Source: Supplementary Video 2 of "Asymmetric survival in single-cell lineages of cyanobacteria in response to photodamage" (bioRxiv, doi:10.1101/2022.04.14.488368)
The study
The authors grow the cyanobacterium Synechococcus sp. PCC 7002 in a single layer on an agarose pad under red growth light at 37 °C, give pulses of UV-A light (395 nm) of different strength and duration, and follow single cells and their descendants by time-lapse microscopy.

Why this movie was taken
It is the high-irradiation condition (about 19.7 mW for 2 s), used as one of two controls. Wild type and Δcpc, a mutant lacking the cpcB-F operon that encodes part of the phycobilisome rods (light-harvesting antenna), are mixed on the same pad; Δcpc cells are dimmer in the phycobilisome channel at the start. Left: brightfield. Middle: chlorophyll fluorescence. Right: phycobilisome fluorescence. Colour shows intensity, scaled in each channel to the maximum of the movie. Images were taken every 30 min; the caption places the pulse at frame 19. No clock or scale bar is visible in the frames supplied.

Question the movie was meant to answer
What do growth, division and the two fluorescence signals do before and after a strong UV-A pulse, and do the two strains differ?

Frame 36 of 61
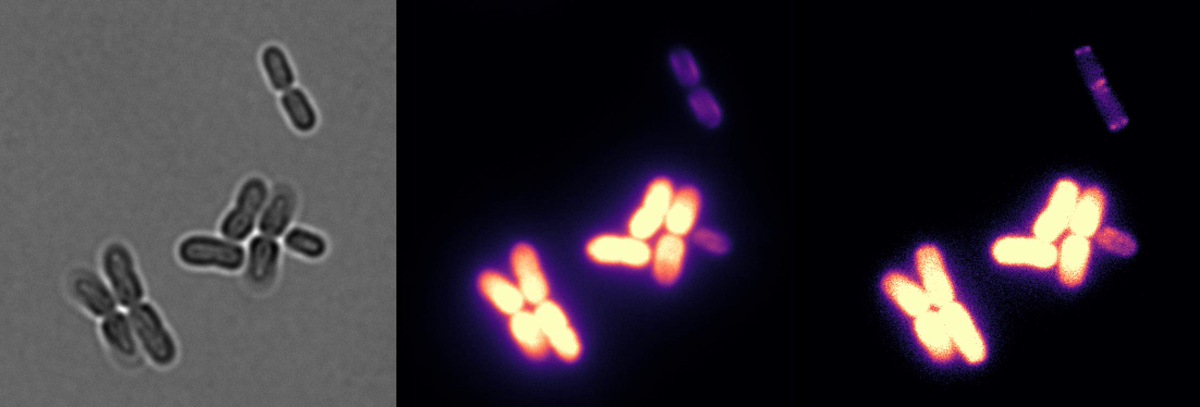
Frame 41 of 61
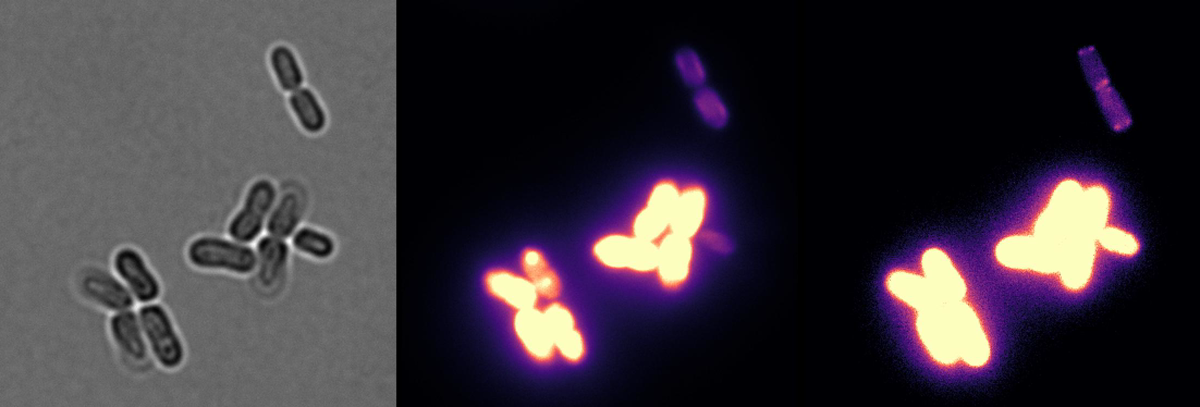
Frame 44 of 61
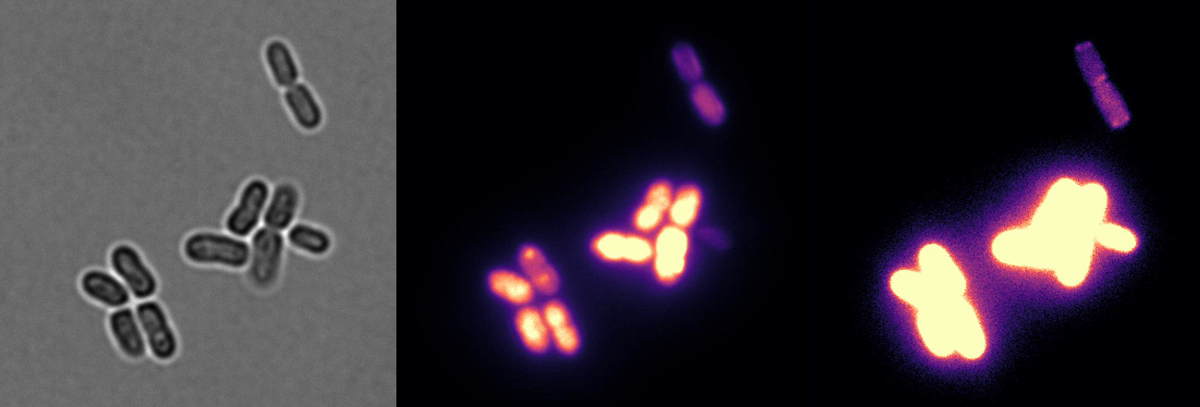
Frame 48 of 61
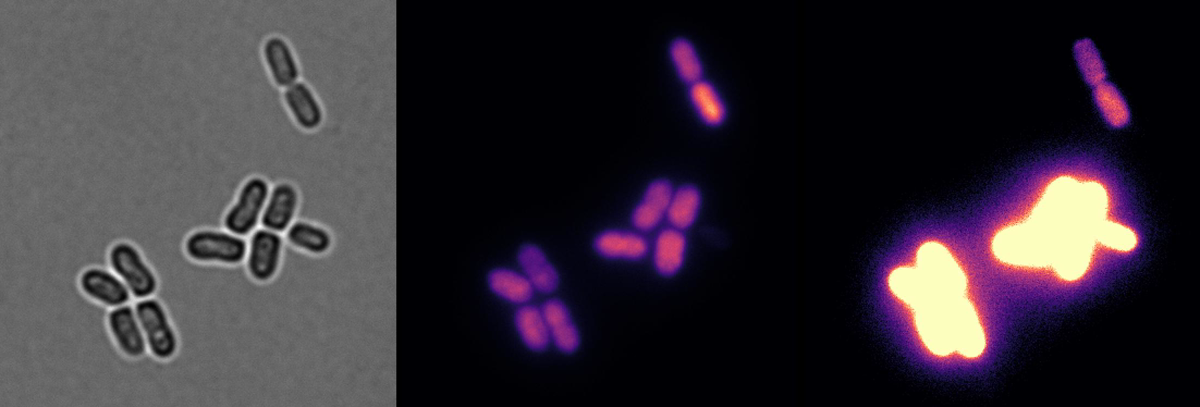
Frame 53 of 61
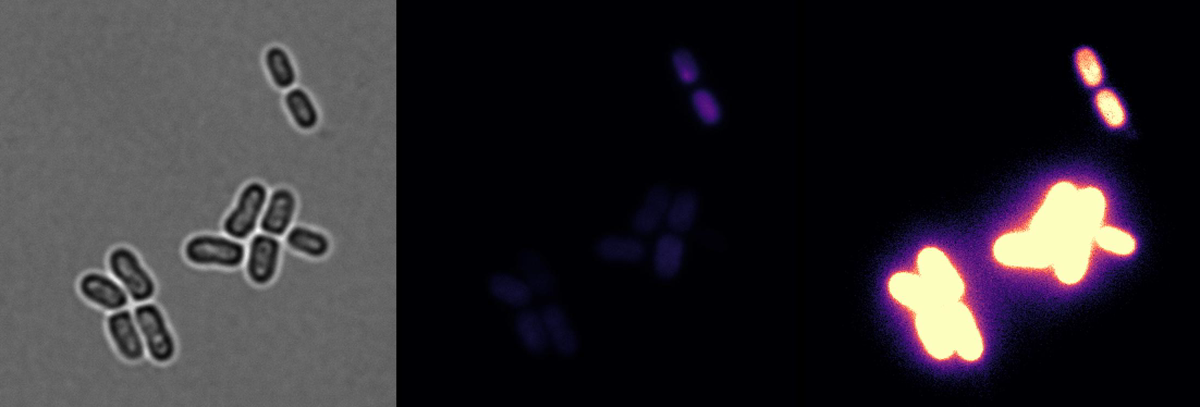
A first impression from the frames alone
Cells without phycocyanin rods end as bright as the display allows in the phycobilisome channel. Seen: cells almost invisible in this channel before the pulse fill evenly and approach or reach display saturation after they collapse, while their chlorophyll emission disappears. The rise is therefore very large, although saturation prevents comparison with wild type. Known: allophycocyanin cores normally pass energy efficiently to chlorophyll, so loss of coupling can reveal emission that was previously quenched. Inference: dim mutant cells may hold many cores that are dark only because they are well coupled. If so, this channel reports the state of energy transfer more than antenna amount, and it fails to identify strain after death. Uptake of wild-type protein, or a new fluorescent breakdown product, remains possible.

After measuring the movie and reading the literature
Dying rod-less mutant cells brighten, as already plotted
After a lethal UV-A pulse, all three visible cells lacking most of their light antenna brighten several-fold in the antenna channel before and during loss of chlorophyll signal; the source paper already plots this, and their apparent equality with wild type comes from a clipped display.

Phycobilisomes are the antenna of cyanobacteria: phycocyanin rods feed an allophycocyanin core, which feeds chlorophyll in the photosystems. The mutant lacks the cpcB-F rod genes. The first reader saw its three cells, nearly invisible at first in the antenna channel, end at display white after a lethal UV-A pulse.

What cannot be settled comes first. Only spectra, lifetimes or a strain without cores could name the emitter, and none was imaged. Decoupling is an inference.

The brightening is seen in 3 of 3 mutant cells, from two lineages. In the isolated pair the signal steps from 12 to 43 of 255 at the pulse, stays low for hours, then climbs to 230-237 by frame 54. Chlorophyll peaks at frames 47-48 and ends near zero, so bleed-through cannot supply the end state, and local background is too low for glare.

The order is less tidy than claimed. In both isolated cells the antenna signal doubles 11-12 frames before chlorophyll half-falls and first rises in parallel with it; only later do they part. That fits antenna detaching before chlorophyll is lost, not a simple loss of the acceptor. The near-zero chlorophyll channel, excited at 645 nm, is also a mild point against intact cores, weakened by its far lower excitation power.

Equal brightness is a display effect. The panel is clipped at both ends and seems to show about 3 to 11 plotted units, whereas wild type peaks at about 20-40 and the mutant at 8-14. The mutant rises 3-8-fold and wild type 4-6-fold, depending on an unknown offset, so a hidden store of cores is neither shown nor excluded.

The source paper already has the finding: Fig. 2m shows it, Fig. 2p plots 17 lineages, and the text offers detachment. Strain is assigned in the first frame, so late overlap does not harm the analysis. Control side only: growing mutants in 2 of 2 other movies stay dim; neither contains a collapsing mutant.

One detail is not plotted. The single mutant cell touching wild type passes mid-scale about 14 frames before the pair and is still at 230 after glare subtraction at frame 39; no plotted trace is so early. Methods say traces with large intensity variation were removed. It had grown slowly. Early independent death is likelier than transfer from a neighbour, and it is one cell.

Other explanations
1. New fluorescent breakdown product or unspecific autofluorescence (about 0.2): not excluded. Fits the near-zero 645 nm channel at the end. Non-viable Synechocystis gain green autofluorescence while pigments vanish (PMC3247844), a different colour from the 665 nm band here.

2. Uptake of wild-type antenna protein (about 0.05 as general cause; about 0.2 as a contributor in cell C). For: C touches wild type and is above 200 by frame 38 (about 19 h), whereas every plotted Δcpc trace is below about 7 units at 20 h. Against: 2 of 3 cells touch no wild type and fill too. Living Δcpc near dying wild type in Video 3 do not fill, but intact cells might exclude protein.

3. Cell C died earlier on its own (about 0.6 for C): it lengthened 38.5 to 44.8 px in frames 1-19 without dividing, whereas the pair's founder divided.

4. Glare from wild type (about 0.02 for the pair: background 0-24 while cells reach 255). C sits in glare of 20-70 but is still 230 after subtraction at frame 39.

5. Chlorophyll bleed-through: below 0.02 for the end state (chlorophyll 1-3). It could add to the early parallel rise at frames 40-47.

6. New core synthesis (about 0.05): unlikely without growth; not tested.

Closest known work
Nearest: the source preprint (opened and read): same condition, same rise, same decoupling idea. Left as new: only the clipping of the movie and the early brightening of one wild-type-touching cell.

PMC4143364 (opened by keyword): phycocyanin-null Synechocystis assembles only allophycocyanin cores, functional with its photosystems. Same mutant type; no death or imaging.

PMC4673099 (opened by keyword): emission of uncoupled phycobilisomes in live Synechocystis, more when ApcD or ApcF is missing. Same principle; not rod-less, not dying.

PMC2518951 (opened by keyword): intense light raises phycoerythrin emission by decoupling in single red-algal phycobilisomes. Inside the rod, in vitro.

PMC3247844 (opened by keyword): viability by loss of red and gain of green autofluorescence; all pigment peaks lost in non-viable samples.

The authors' reference 18 on mechanically induced photodamage, cited for the same order of events, was not found in PubMed Central, so not opened.

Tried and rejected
Late chlorophyll bleed-through and glare for the isolated pair: rejected by per-cell traces and background. Focus jump: the pair's brightfield template match stays 0.86-0.99. Spliced frames: none evident in frame statistics, apart from the step at frame 20. My own first wording, that the rise follows loss of chlorophyll: narrowed, because the rise starts earlier and first runs parallel. My claim that both strains rise alike: narrowed, because it depends on an unknown camera offset. Wild-type peak could not be recovered from clipped pixels; Fig. 2 was read by eye. Peak time of cell C from saturated width: kept as uncertain because glare peaks at about the same time. Chlorophyll for C is above zero mostly through glare late on, so its traces were glare-subtracted.

